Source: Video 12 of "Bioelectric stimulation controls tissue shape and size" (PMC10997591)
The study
The authors grow MDCK-II (canine kidney) cells in a basement membrane gel, where single cells form spherical cysts with one cell layer around a hollow lumen. They apply a direct-current electric field in a perfused bioreactor, film the cysts, and test with inhibitors what cell processes are involved in the response.

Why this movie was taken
It is one of the inhibitor tests. The cyst was treated with 50 µM LY294002, which inhibits phosphoinositide 3-kinase (PI3K), a kinase in the pathway cells use for directed migration in electric fields. The drug was given for 60 min beforehand and kept in the perfusion medium. Stimulation is at medium current (1.1 mA/mm², about 7.5 V/cm). The label "Field -->" marks the field pointing right: the anode is on the left, the cathode on the right. Single panel, grey: membrane dye (MemGlow 488), 40x confocal. Six frames, 10 min apart, clock printed from 0 to 50 min. Scale bar 20 µm.

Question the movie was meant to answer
What happens to the size and shape of a PI3K-inhibited cyst, and to its wall on each side, during electrical stimulation?

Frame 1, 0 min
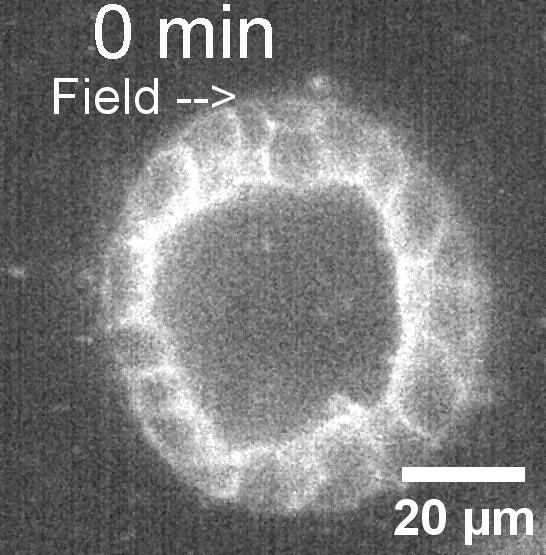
The MDCK cyst is a closed shell of polarised kidney cells, one layer thick, around a fluid-filled lumen. Their apical membranes face the lumen, lateral membranes join neighbours beneath tight junctions, and basal surfaces rest on the gel. In such cysts, cells pump ions, chiefly chloride, into the lumen and water follows; the sealed junctions hold that fluid, so lumen size reflects the balance of secretion, leak and wall tension.

The field can act in two ways: by driving ions across the epithelium, which could change volume, and by giving cells a directional cue, which could redistribute the wall. PI3K helps many migrating cells read that cue, so blocking it with LY294002 tests whether swelling or wall asymmetry depends on this pathway.

At the start the inhibited cyst is intact and inflated, about 63 by 67 µm, with a single open lumen about 40 µm across. The membrane dye is strongest along the continuous apical border, probably because microvilli pack membrane there, and lateral membranes separate individual cells. An hour of drug has therefore not collapsed the lumen. The wall is already uneven, roughly 8 µm thick on the anode side and 15 µm on the cathode side, so later asymmetry must be judged against this baseline.

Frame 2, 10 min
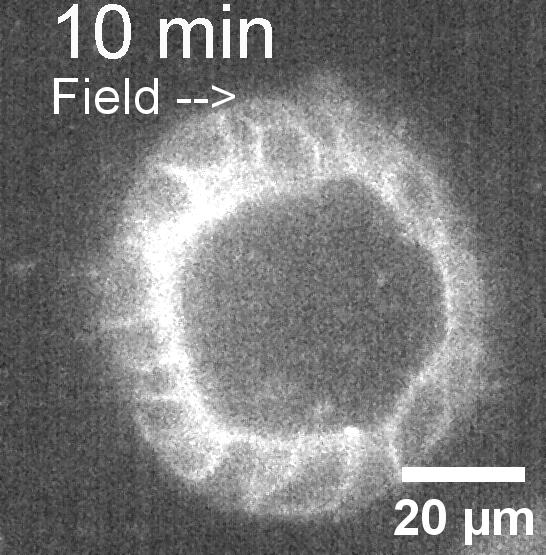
Within ten minutes the PI3K-inhibited cyst has reversed its wall asymmetry. Anode-side cells are now taller, with the wall rising from about 8 to 13 µm and lateral membranes running as long radial lines. Cathode-side cells have flattened from about 15 to 6 µm. The basal outline barely moves, at about 62 by 68 µm, so the apical surface and lumen have shifted toward the cathode inside a nearly fixed shell.

The direction is the telling part. Untreated MDCK cysts in the same study do the opposite: they pile up tall cells toward the cathode and thin their anode wall (Supplementary Movies 2 and 8). LY294002 monolayers likewise advance toward the anode, whereas untreated ones go toward the cathode (Supplementary Movie 11 and its legend). So the inhibited cells still sense the field but seem to read it with opposite sign, which suggests PI3K helps set the direction of the response rather than permitting it.

The lumen is about 43 by 40 µm, its section at most slightly larger, so there is no clear inflation yet; its smooth border suggests the epithelium remains sealed. Cells may be crawling around the wall toward the anode, reshaping in place, or both; without nuclei they cannot be followed. Apical dye has strengthened toward the anode and weakened toward the cathode, consistent with membrane crowding and stretching.

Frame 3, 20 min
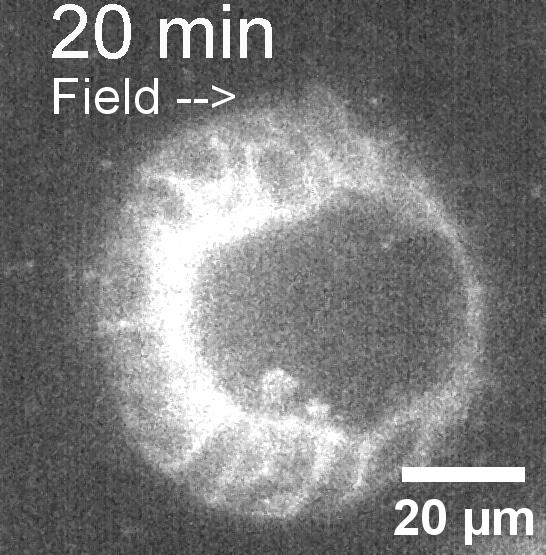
The PI3K-inhibited cyst keeps pushing its wall asymmetry in the same direction, more slowly than in the first ten minutes. Anode-side cells have thickened from about 13 to 15 µm, while the cathode-side wall has thinned from about 6 to 3 µm, leaving a stretched, squamous-like sheet. The continued trend makes a one-off focal shift a weaker explanation.

The basal outline stays near 62 by 67 µm, and the lumen has moved cathodeward and become more oblique without clearly gaining area. The cells are therefore redistributing tissue around the lumen rather than inflating the cyst.

Apical membrane dye has intensified and broadened toward the anode, probably as apical surfaces crowd, fold or tilt there. Two membrane-rich bodies, the larger about 5 µm, now stand out in the lumen beside the lower wall, where only a faint patch was visible before. They may be apical blebs or shed material. The cathode-side wall is thin but shows no break, and the lumen has not collapsed.

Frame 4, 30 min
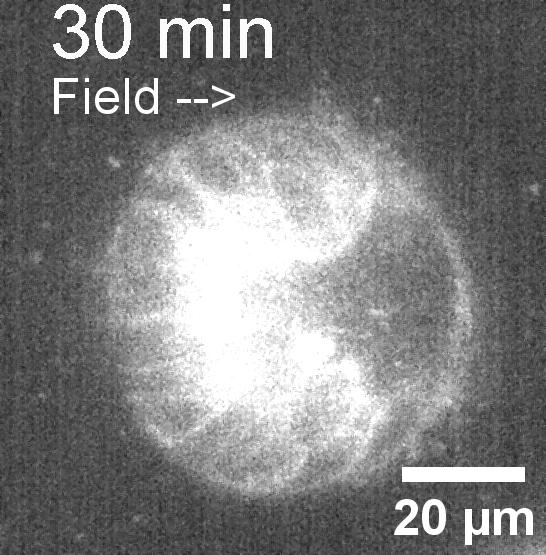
The PI3K-inhibited cyst now goes beyond tilting its wall: tissue on the anode side bulges deep into the lumen and the cavity is being lost. The cell bodies there span only about 11 or 12 µm from their basal surface; beyond them a saturated band, probably folded or crowded apical membrane, extends the bulge to 22 to 25 µm or more. Rounded shoulders from the upper and lower walls narrow the lumen to a pocket against the cathode side, where the wall remains a thin, continuous sheet with no visible break.

The basal outline has contracted to about 60 by 63 µm, losing about a tenth of its section area, so the cyst is no longer a fixed shell. The lumen lost more section area than the outline did, so fluid probably leaked or was reabsorbed, while cells swelled, folded inward or moved into this plane. A slanted apical surface or focal drift could exaggerate the loss and explain the haze.

The luminal body now nearly joins the lower bulge, favouring an apical protrusion over shed debris. Losing the cavity is not by itself a sign of PI3K loss: an untreated cyst in the same study also fills most of its lumen with tall cells, leaving a pocket, but on the anode side (Supplementary Movie 8). The two cysts look like mirror images.

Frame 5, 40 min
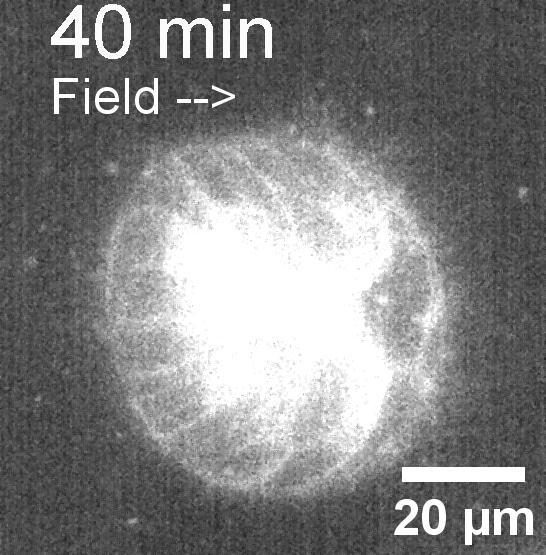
The PI3K-inhibited cyst keeps deflating, more slowly than in the previous ten minutes. Its outline shrinks from about 60 by 63 to 58 by 59 µm, losing about 6% of its section. The anode and lower edges stay nearly fixed while the cathode wall retreats 3 to 5 µm and the upper wall about 3 µm. Specks in the gel beyond those two walls are drawn inward by about 1 µm, more than specks on the other sides. The gel is therefore relaxing around a cyst that is really contracting, and a focal shift alone would not explain this.

The lumen is reduced to a pocket roughly 10 by 18 µm against the cathode wall, still losing more section than the outline does. Fluid has probably left through leaking junctions or reabsorption, letting the stretched wall recoil. That wall shows no obvious gap, but a dye-rich patch on it may mark local folding or thickening.

The upper and lower cells crowd toward each other, with slanted lateral membranes, and saturated membrane signal fills most of the former cavity. The thick wall is still on the anode side, opposite to untreated cysts in the same study. Because an untreated cyst can also lose most of its lumen section, this shrinkage cannot be attributed to PI3K loss.

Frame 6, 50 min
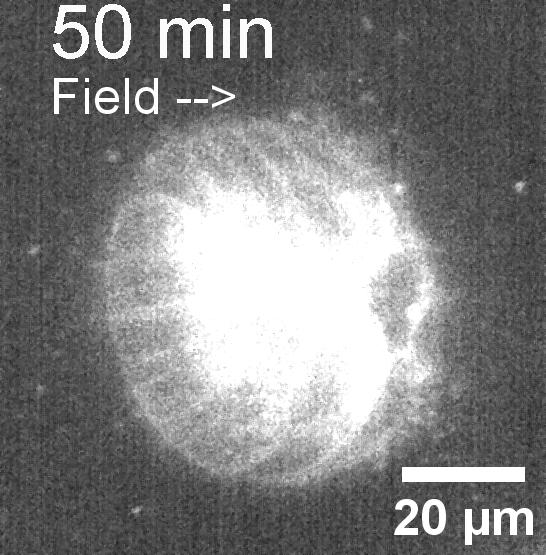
The PI3K-inhibited cyst has nearly finished deflating: its outline holds at about 56 by 60 µm, while the remaining lumen shrinks slightly to about 8 by 15 µm. The whole cyst shifts about 2 µm, but specks in the surrounding gel shift similarly, so this is not migration.

The main change is in the cathode wall. Its dye-rich patch has brightened and become knobbly, and the wall now meets the central apical mass at the pocket's lower end. This supports buckling: a sheet stretched early on probably has excess membrane once lumen pressure falls, although local blebbing could look similar. No gap is resolved, so the route of fluid loss remains unknown.

Anode-side cells still stand about 12 µm tall around the saturated centre. Over 50 min, the cyst showed strong early wall asymmetry, then shrinkage without clear inflation. LY294002 therefore did not stop the wall from becoming asymmetric; it probably reversed it, since untreated cysts in the same study thicken toward the cathode. Size is less telling, because some untreated cysts inflate strongly and another hardly does.

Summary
MDCK cysts are sealed epithelial shells whose lumen volume depends on ion-driven secretion, leak and wall tension. This cyst, treated with LY294002, began inflated, about 63 by 67 µm around a 40 µm lumen, with its thicker wall toward the cathode. By 10 min that asymmetry had reversed: anode-side cells stood about 13 µm tall, cathode-side cells had flattened to about 6 µm, and the basal outline barely changed. By 20 min the walls measured about 15 and 3 µm. This is the opposite of untreated cysts in the same study, which thicken toward the cathode, so the inhibited cells probably read the field with reversed sign. At 30 min the lumen was collapsing as tissue shoulders folded inward, and the outline made its largest contraction. At 40 min the cathode and upper walls had retreated further, and by 50 min the cyst was about 56 by 60 µm, with a pocket of about 8 by 15 µm beside a knobbly cathode wall. The route of fluid loss was not visible.

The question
The wall thickened toward the anode and thinned toward the cathode, shown best by comparing 0 with 10 and 20 min. Untreated cysts do the reverse (Supplementary Movies 2 and 8), and LY294002 monolayers also advance toward the anode (Supplementary Movie 11). PI3K inhibition thus appears to flip the direction of the response without abolishing it. The cyst did not visibly inflate, although its legend calls it inflating: the lumen section rose by less than a tenth at 10 min, and the outline held through 20 min. It then lost about a fifth of its section area by 50 min, along with nearly all its visible lumen, while staying roughly round. The movie answers clearly for the wall and partly for size, because one optical plane cannot give volume. The deflation cannot be assigned to PI3K loss: this is one cyst, without an unstimulated drug control or proof of inhibition, and an untreated cyst also lost most of its lumen section without inflating (Supplementary Movie 8).

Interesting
The reversed asymmetry is clear in this cyst, its cause less so. Cells may crawl around the wall toward the anode, as monolayers do, or change height in place. Labelled nuclei tracked with and without LY294002, and a second PI3K inhibitor, would separate migration from reshaping and test specificity.

Wall asymmetry preceded volume loss. The two may be separate processes, or stretching may have made the cathode wall leak. The order is fairly certain, the link speculative. Switching the field off or reversing it at 15 min, with dextran in the medium to detect leaks, would test this.

Central membrane signal rose until it saturated. An untreated cyst that filled with tall cells brightened in the same way, on its cathode side, so crowded apical and lateral membranes are the likeliest source; dye entry through leaky junctions or focal drift might add to it. The rise is certain, its cause unproven. Unsaturated z-stacks with an apical marker and a separate permeability tracer would distinguish these.

The thinned cathode wall became knobbly at 40 to 50 min as the cyst shrank. Excess membrane may buckle when tension falls, or cells facing the cathode may bleb from damage. I am moderately sure of the texture and unsure of its cause. Actin and myosin reporters, a viability dye and deflation by micropuncture without a field would separate these.

